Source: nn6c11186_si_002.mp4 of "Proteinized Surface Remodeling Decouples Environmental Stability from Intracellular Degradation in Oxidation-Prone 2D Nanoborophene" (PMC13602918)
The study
The authors make thin sheets of boron (borophene, BPH), coat some with human serum albumin (PBPH), and compare their stability and their fate in cultured A549 human lung cancer cells.

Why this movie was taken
It is part of the live-cell imaging of treated cells. No dye is used: holotomography measures refractive index, so brighter grey means higher index. Untreated A549 cells also contain high-index lipid droplets. The panel is a single XY view; some movies in the set also step through Z, so the focal plane may change. The printed counter (of 361) advances 2 min per time point; the usable frames run from 06:04:00 to 09:58:00. Scale bar 5 µm. By file order this is the uncoated BPH movie listed as a 16 h timelapse, but the counter implies about 12 h, so whether the material is BPH or PBPH is unsure.

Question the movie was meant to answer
How do the borophene material and the cell behave relative to each other over hours, and where is the material found?

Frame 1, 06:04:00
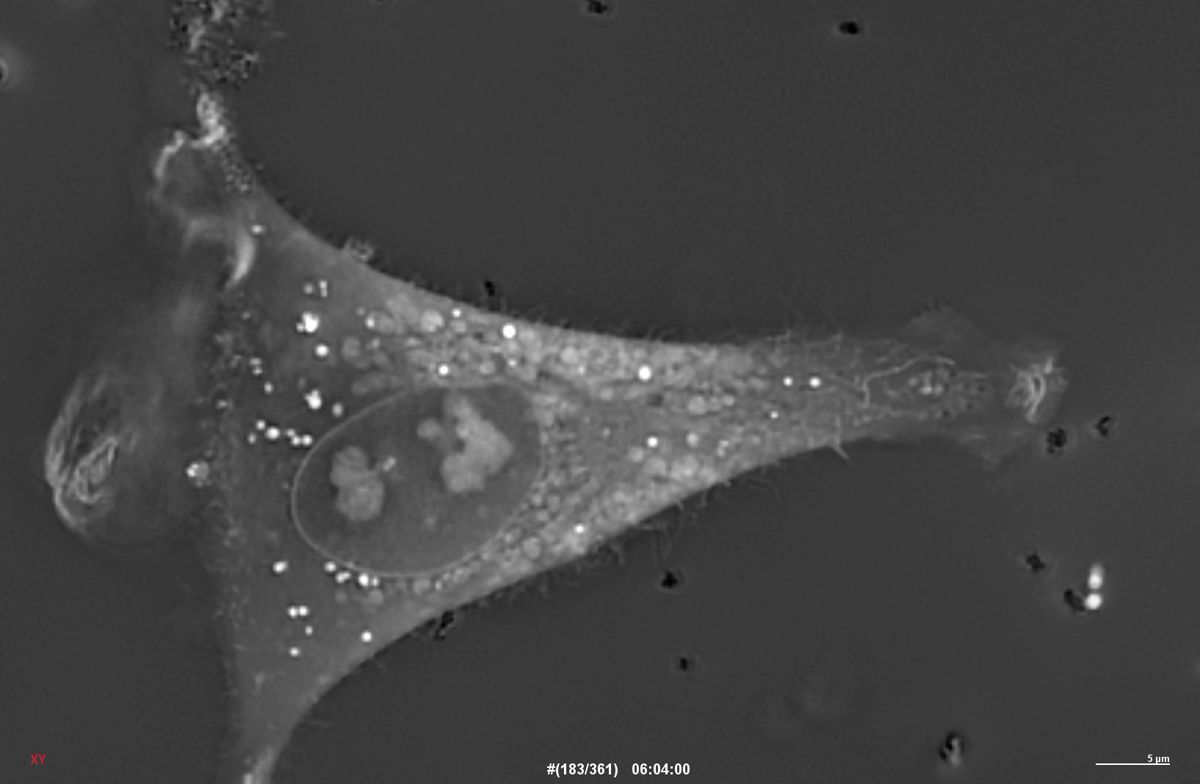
This is a single A549 lung cancer cell in interphase. Its nuclear envelope is a smooth, intact rim around two large, lobed nucleoli, where ribosomes are made and packed RNA and protein raise the refractive index. Intermediate-index round organelles crowd beside the nucleus and into the long arm, probably endosomes, lysosomes and lamellar-type bodies with some mitochondria. The small, very bright beads in the thinner cytoplasm are most likely lipid droplets, though index alone cannot exclude internalised material.

The cell is spread and polarised. A crumpled fold at the tip of the long arm looks like an actin-driven ruffle, and fine filopodia or retraction fibres fringe the flanks. On the broad side, folded, curtain-like sheets lie partly beyond the cell edge with no lamella beneath them in this plane; they could be tall ruffles or crumpled foreign material lodged against the cell. In other cells, ruffles can fold back and enclose fluid and particles by macropinocytosis, a plausible entry route here, but no uptake can be judged from one frame.

The experiment asks whether borophene sheets stay outside, stick to the membrane or enter vesicles. Candidate material includes the dark-cored specks on the substrate, some touching the cell edge, and the granular cluster at its upper corner; dark cores may reflect strong scattering rather than low index. Six hours into the recording, the cell shows no blebbing, rounding or nuclear condensation.

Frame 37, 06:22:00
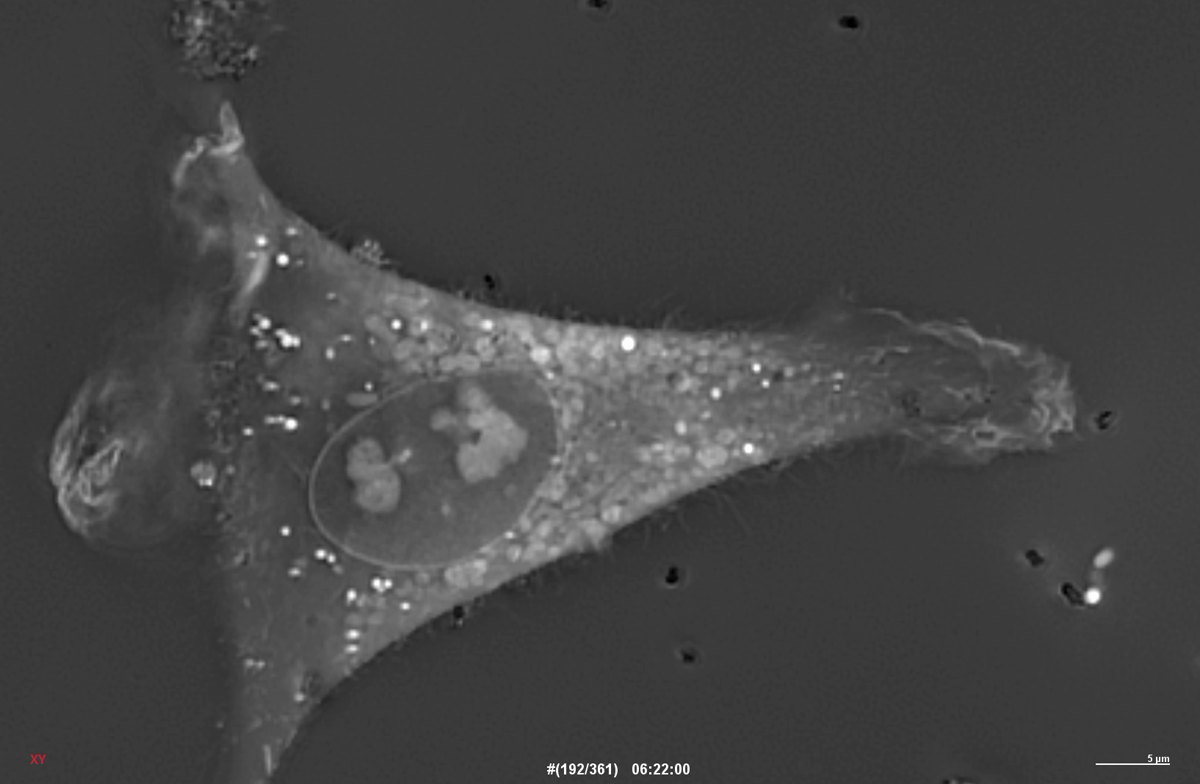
The cell is strengthening its front at the end of the long arm: the small crumpled fold there has widened into a ruffled lamellipodium, probably through Arp2/3-driven actin assembly. The nucleus has shifted about 1 µm toward that arm with its nucleoli unchanged in shape, and the opposite upper corner has drawn away from the granular cluster, which stayed on the substrate. Together these suggest polarised movement toward the arm, while the crumpled sheets beyond the broad side persist.

The new front has also captured material. A dark-cored speck beside the tip met the advancing edge between 06:08 and 06:10, then travelled back through the lamella, roughly 10 µm in all by 06:22 or about 0.7 µm/min, while a neighbouring speck stayed put. That path fits a particle bound to the membrane and carried by retrograde actin flow, or one already in a macropinosome; a single plane cannot separate these.

The bright beads have rearranged throughout the cytoplasm, consistent with motor-driven transport along microtubules plus some movement in and out of focus.

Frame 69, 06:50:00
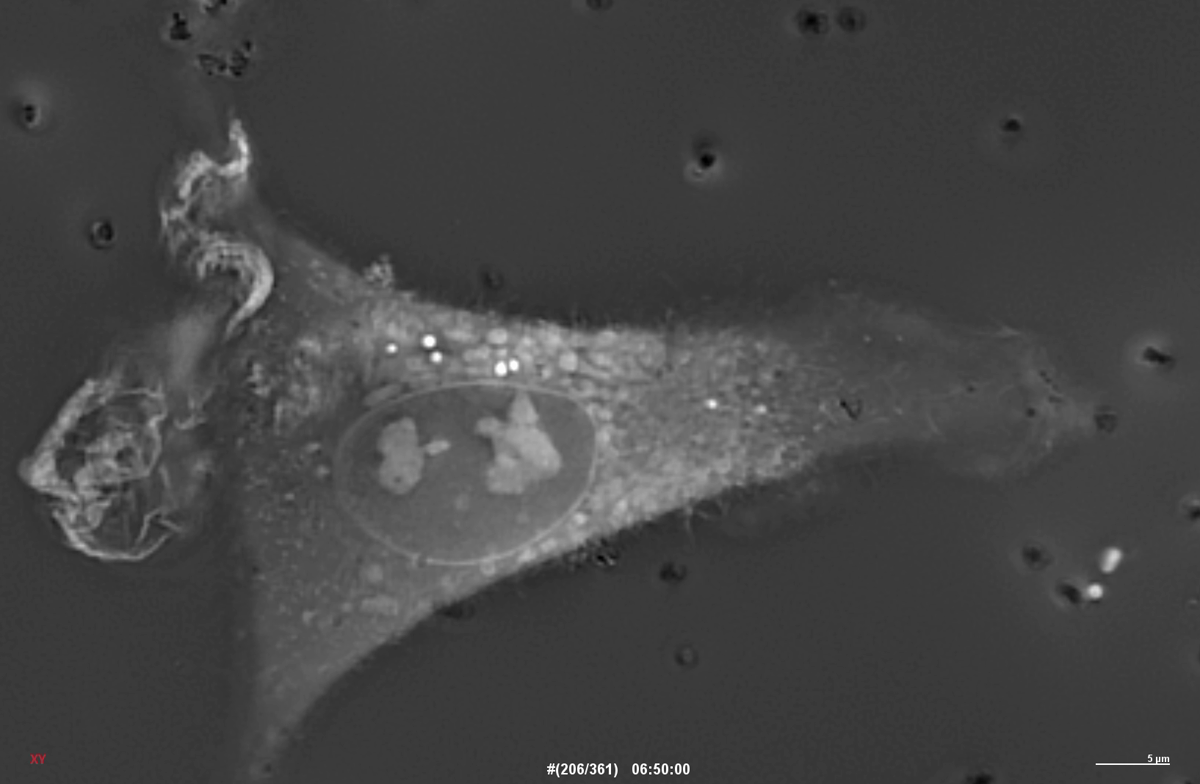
The cell keeps moving toward its long arm. The nucleus travels about 2 µm that way and its long axis swings closer to the arm's, while the front gains 1–2 µm and the opposite broad edge draws in by 1–2 µm. This fits front protrusion with rear contraction, in which actomyosin and microtubule motors probably carry the nucleus along. A separate crumpled ruffle pushes out from the lower flank by 06:42 and has faded by 06:50, the turnover within minutes expected of actin-driven membrane. The nuclear envelope and nucleoli remain intact, with no sign of acute toxicity.

The front reached the second speck at the tip by 06:34, but the speck has not moved, so contact alone does not capture it. The captured speck can be followed along the lamella and now lies about 4 µm further back, so its transport has slowed to about 0.15 µm/min. A granular aggregate on the upper flank shifted with the cell edge while a nearby substrate speck stayed fixed, suggesting it is surface-bound. Other specks change position between time points, probably drifting in the medium.

A focal shift probably explains the missing beads and the sharper crumpled sheets at the rear, so neither shows lipid loss or new ruffling.

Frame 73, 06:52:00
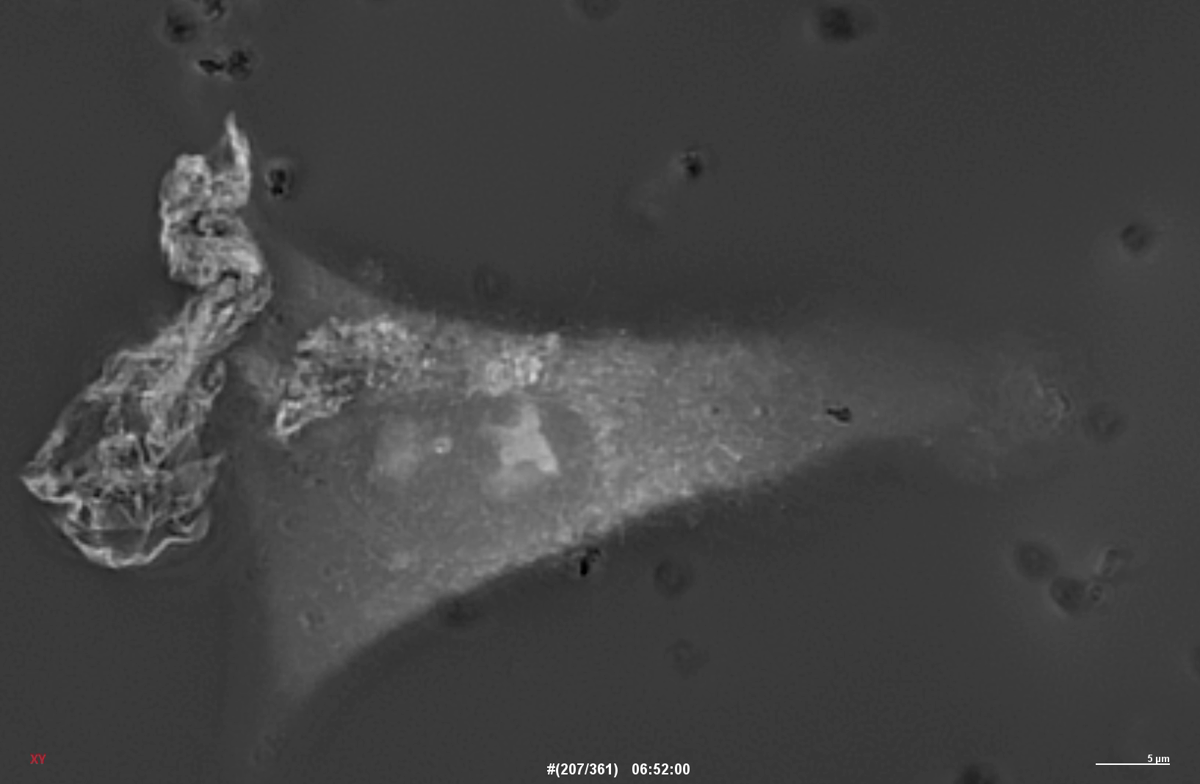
The cell itself has barely moved: the counter holds at 06:52 while focus steps through depth, so most of this change is anatomy. The plane probably rises, because the nuclear rim, lower organelles and thin lamella all fade. The two crumpled sheets at the rear are parts of one tall, folded mass, joined higher up and standing mostly outside the cell outline. A second crumpled patch of similar texture lies over the cytoplasm beside the nucleus; it could be a dorsal ruffle or a layer of adherent material. Fine texture across the rest of the cell may be microvilli.

The dark-cored speck in the lamella becomes sharper as the lamella fades, so it probably sits at or near the upper surface. That favours membrane-bound carriage by retrograde flow over a macropinosome, without proving it. The lower-flank speck behaves similarly, while the upper-flank aggregate blurs and likely lies lower. A new speck beside the upper rear corner appeared since 06:50, probably drifting in.

Because depth changes this much, the bead rearrangement noted earlier is weak evidence for transport.

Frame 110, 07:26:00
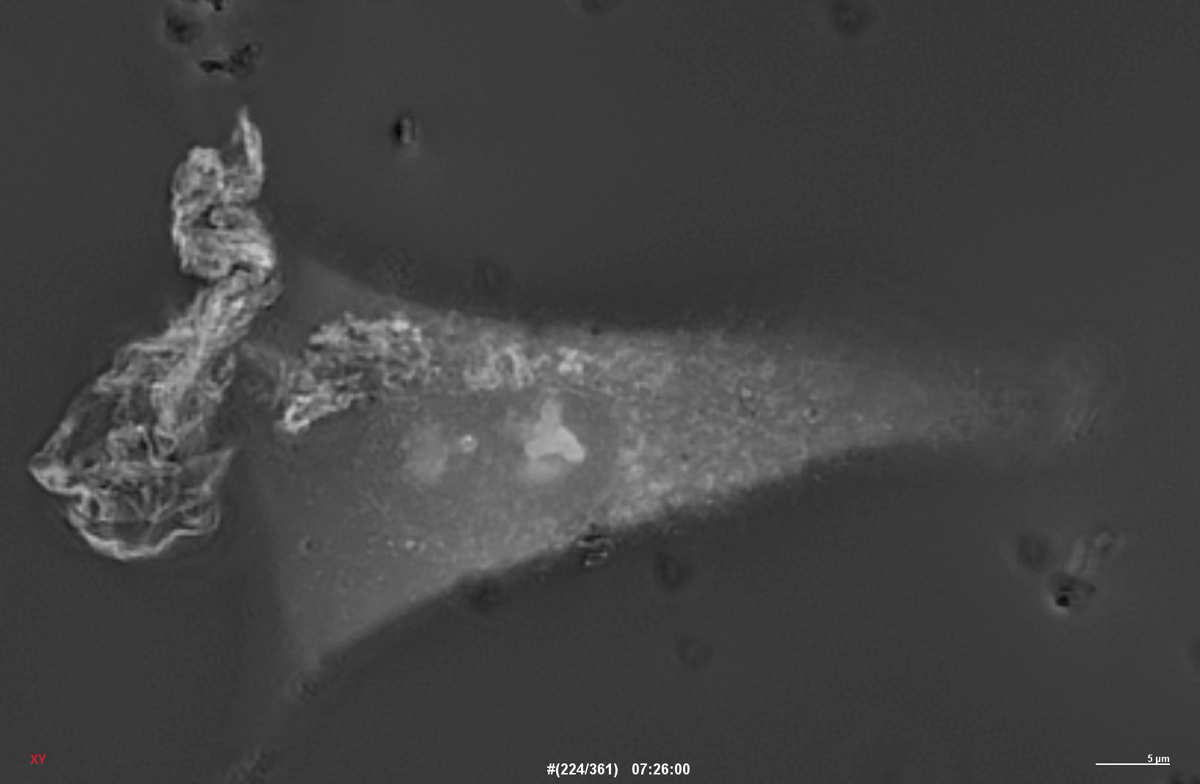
The cell keeps migrating toward its long arm: the nucleus moves about 2 µm that way, the faint crumpled tip about as far, and the rear corner draws in slightly. The nucleoli keep their lobed shapes at matching focus, so nuclear transport continues without visible damage.

The captured speck is carried about 6 µm in the opposite direction by 07:20, pausing until about 06:58. It stays sharp while the nucleus fades, then is lost when deeper nuclear detail returns, which strengthens the case for upper-surface carriage by rearward actin flow rather than internalisation. Its average speed, about 0.2 µm/min, is much slower than just after capture; beads bound to fibroblast lamellipodia travel at the speed of actin flow, which slows behind the front (PMC5299216).

The crumpled mass at the rear keeps the same folds throughout, whereas linear ruffles form within about a minute and circular dorsal ruffles vanish within 5–30 min (PMC11507850). At some depths a narrow bridge joins it to the patch over the cell. At 07:16–07:18 a loose sheet of similar crumpled texture, more than 20 µm long, passes beside the cell and is gone by 07:20, so such material floats free here. Both observations favour foreign material stuck to the cell over membrane, possibly borophene-rich, although it lacks the dark cores of the specks.

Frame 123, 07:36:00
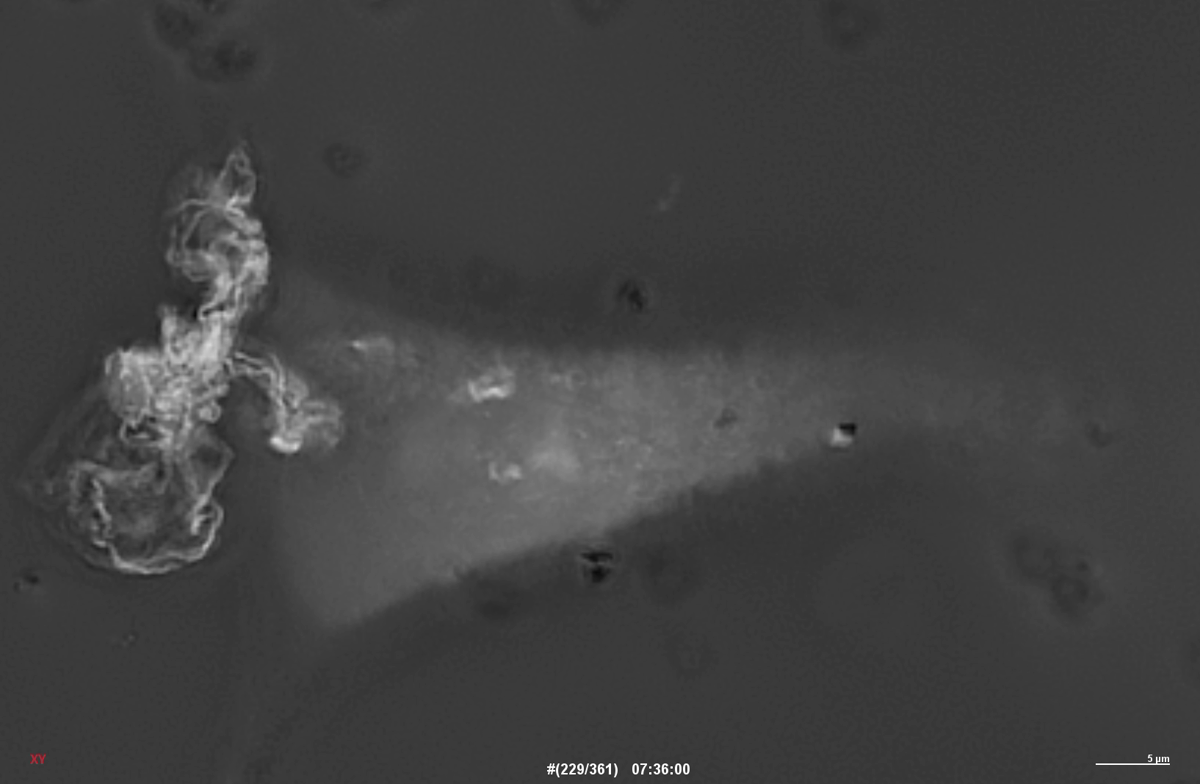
The cell holds its position and shape over these ten minutes, with the remaining nucleolus at almost the same place; most of the change is focus, which steps within the 07:30 and 07:36 time points. The nucleoli and fine organelles fade in turn, while short curved ridges, probably microvilli or small dorsal folds, appear briefly.

Higher up, the dorsal patch breaks into separate islands, the tops of an uneven layer. The rear mass changes from an open web to a dense lobe above a loop within the single 07:36 time point, so these are two sections through the same folds and not a change of shape. Its bridge arches onto the cell's broad side. This strengthens the case for one crumpled mass, possibly borophene-rich, draped over the cell, with no sign that the cell is engulfing it. Retained membrane folds remain possible without a chemical label.

A dark speck over the arm is sharp at 07:32–07:34, within 1 µm of where the captured speck was last seen at 07:20, so it is probably the same one, still on the upper surface; it then blurs about 1 µm nearer the nucleus. A small bright patch above the nucleus, seen only at 07:36, could be a ruffle or newly settled material. The speck at the lower flank turns but stays within about 1 µm of the same place, so it is attached rather than drifting.

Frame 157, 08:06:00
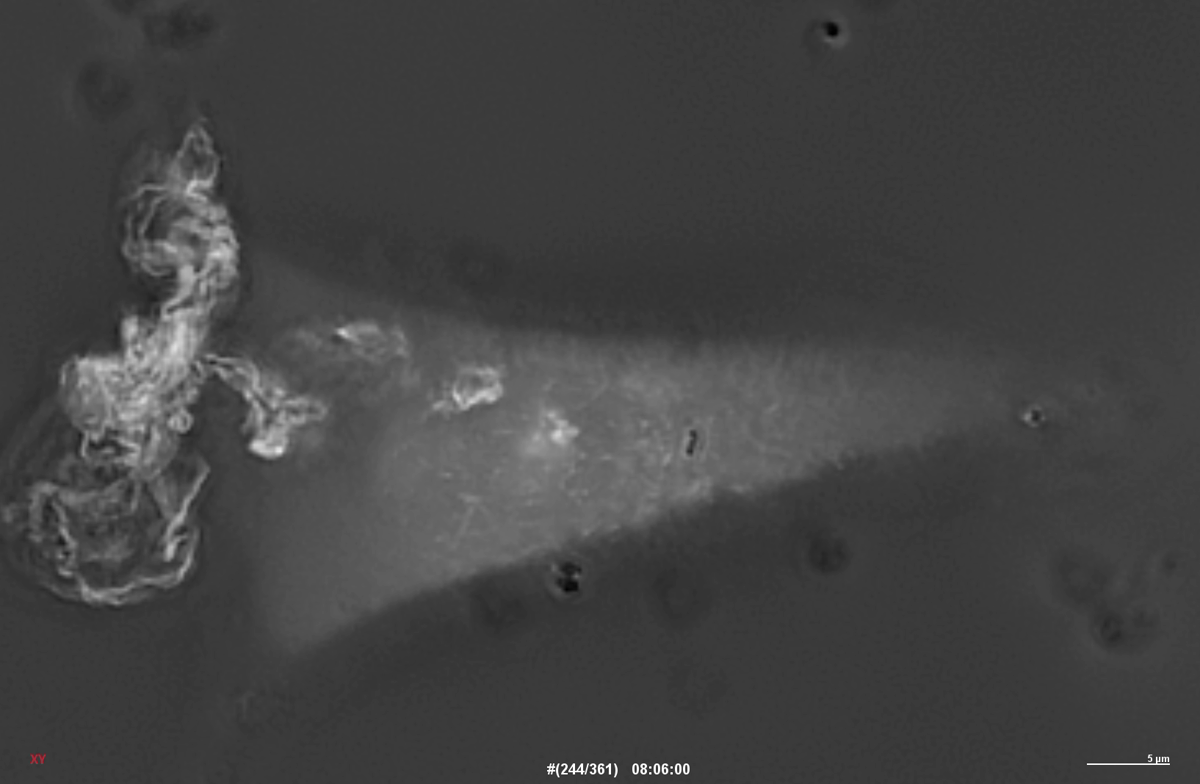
The cell's upper surface keeps carrying attached material rearward while the cell's rear creeps about 1 µm toward the arm. The dark-cored speck over the arm travels about 3 µm toward the nucleus and stays sharp at this height, which fits coupling to retrograde actin flow, now near 0.1 µm/min. The speck on the lower flank also moves 1–2 µm rearward in small steps. A small bright cluster near the upper flank travels about 4 µm across the cell to lie over the blurred nucleolus, so surface transport here is not only along the arm.

The final view is enlarged about 11%, so the rear mass has not moved outward. The foot of its bridge moves with the cell's rear edge, to within a few tenths of a micrometre; the cell carries it forward, and no separate pulling is needed. The mass shows its open-web section at 07:56–08:00 and its dense-lobe section again by 08:02. The same two sections appeared at one moment at 07:36, so the mass shifted slightly in height or the focus did, without refolding.

Short surface ridges appear and rearrange over minutes, probably microvilli or small dorsal ruffles. No engulfment is visible, and the nucleus is out of focus, so its health cannot be judged.

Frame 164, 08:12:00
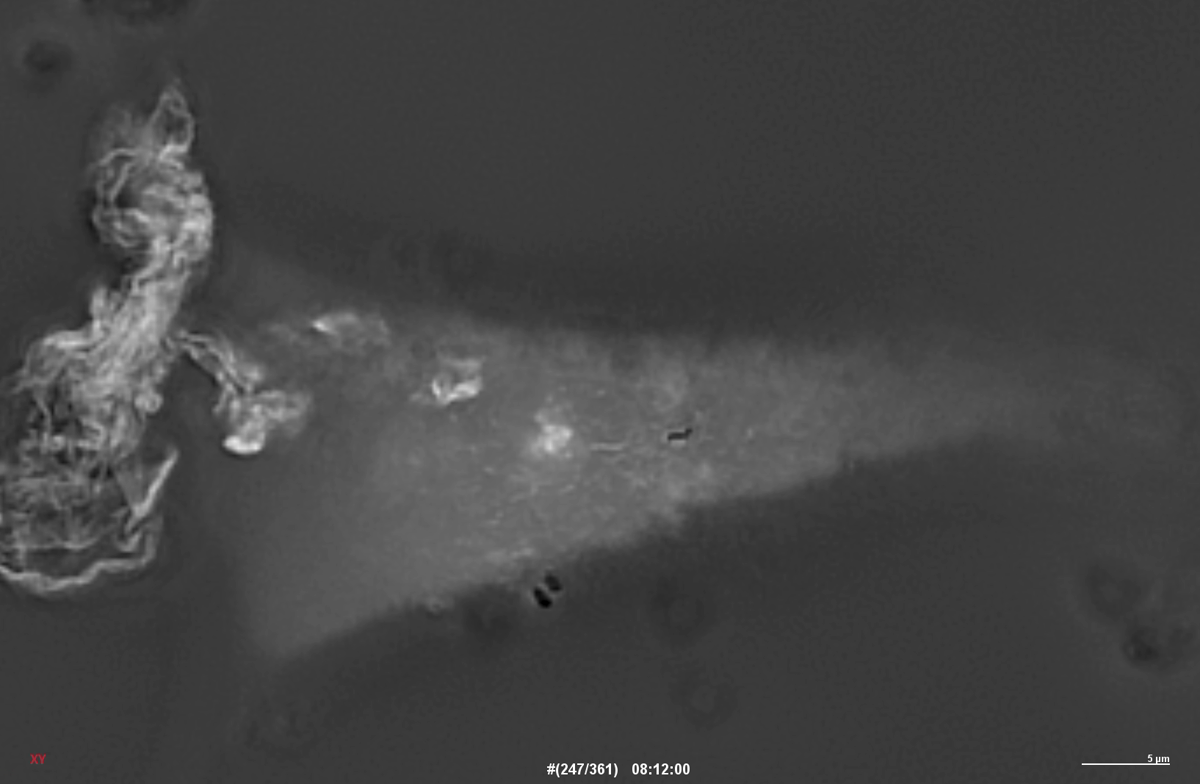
The crumpled mass at the cell's rear presents another section of itself, with no sign that it unfolds. The dense lobe seen until 08:10 gives way by 08:12 to an open web, the same fold pattern seen at 07:56, and the web's outline was already faintly visible around the lobe. Dorsal islands on the cell change little, so the mass probably lifts slightly through a steady plane, although a small focus change may contribute. The upper column, bridge and bridge foot hardly move, so the mass stays anchored on the cell.

The dark-cored speck over the arm swings from across the arm to nearly along it by 08:08, shifts about 1 µm rearward by 08:10, then stalls. Pivoting suggests a loose attachment point on the upper surface, with intermittent coupling to actin flow. The lower-flank speck also moves back about 1 µm.

The bright cluster above the nucleus now overlies the diffuse glow of the nucleolus and looks compact, which fits settled or surface-bound material more than a transient ruffle. By 08:12 a thin line runs from it toward the dark speck, perhaps a surface ridge or fibre. Fine surface ridges keep rearranging, but no engulfment is visible.

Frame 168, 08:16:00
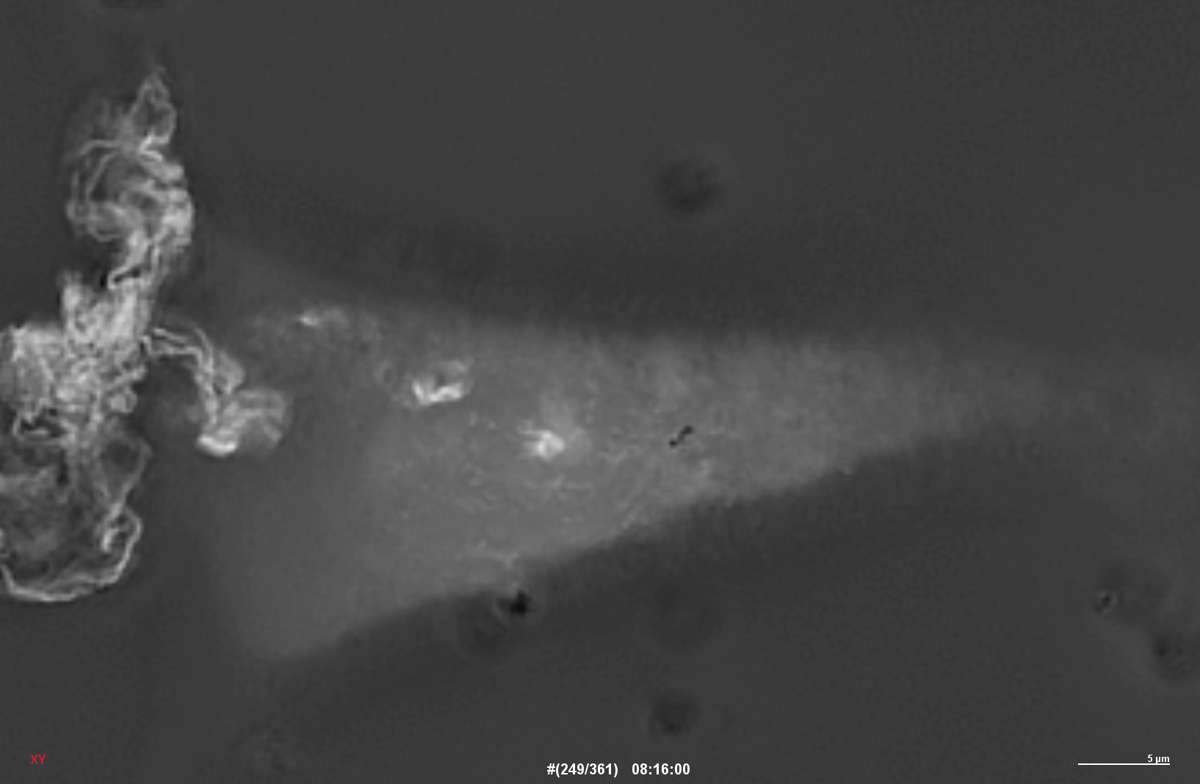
The crumpled mass at the rear returns to its dense-lobe section in one quick step while the cell keeps its outline. By 08:14 it closely matches the pattern seen at 08:02 and largely holds it to 08:16. The upper column and most of the outer loop stay in place once the roughly 5% enlargement is allowed for. A fold pattern that comes back in detail fits an elastic body rocking gently in height about its anchor, or a small depth change, and argues against repeated refolding.

The cell's surface still moves attached material: the lower-flank speck shifts about 1 µm rearward in steps. The dark speck over the arm only swings, across the arm at 08:14 and oblique by 08:16, so its attachment point appears held. The thin line between it and the bright cluster above the nucleus is clearest at 08:14, then fades; it may be a surface ridge or fibre. That cluster persists, but no engulfment is visible.

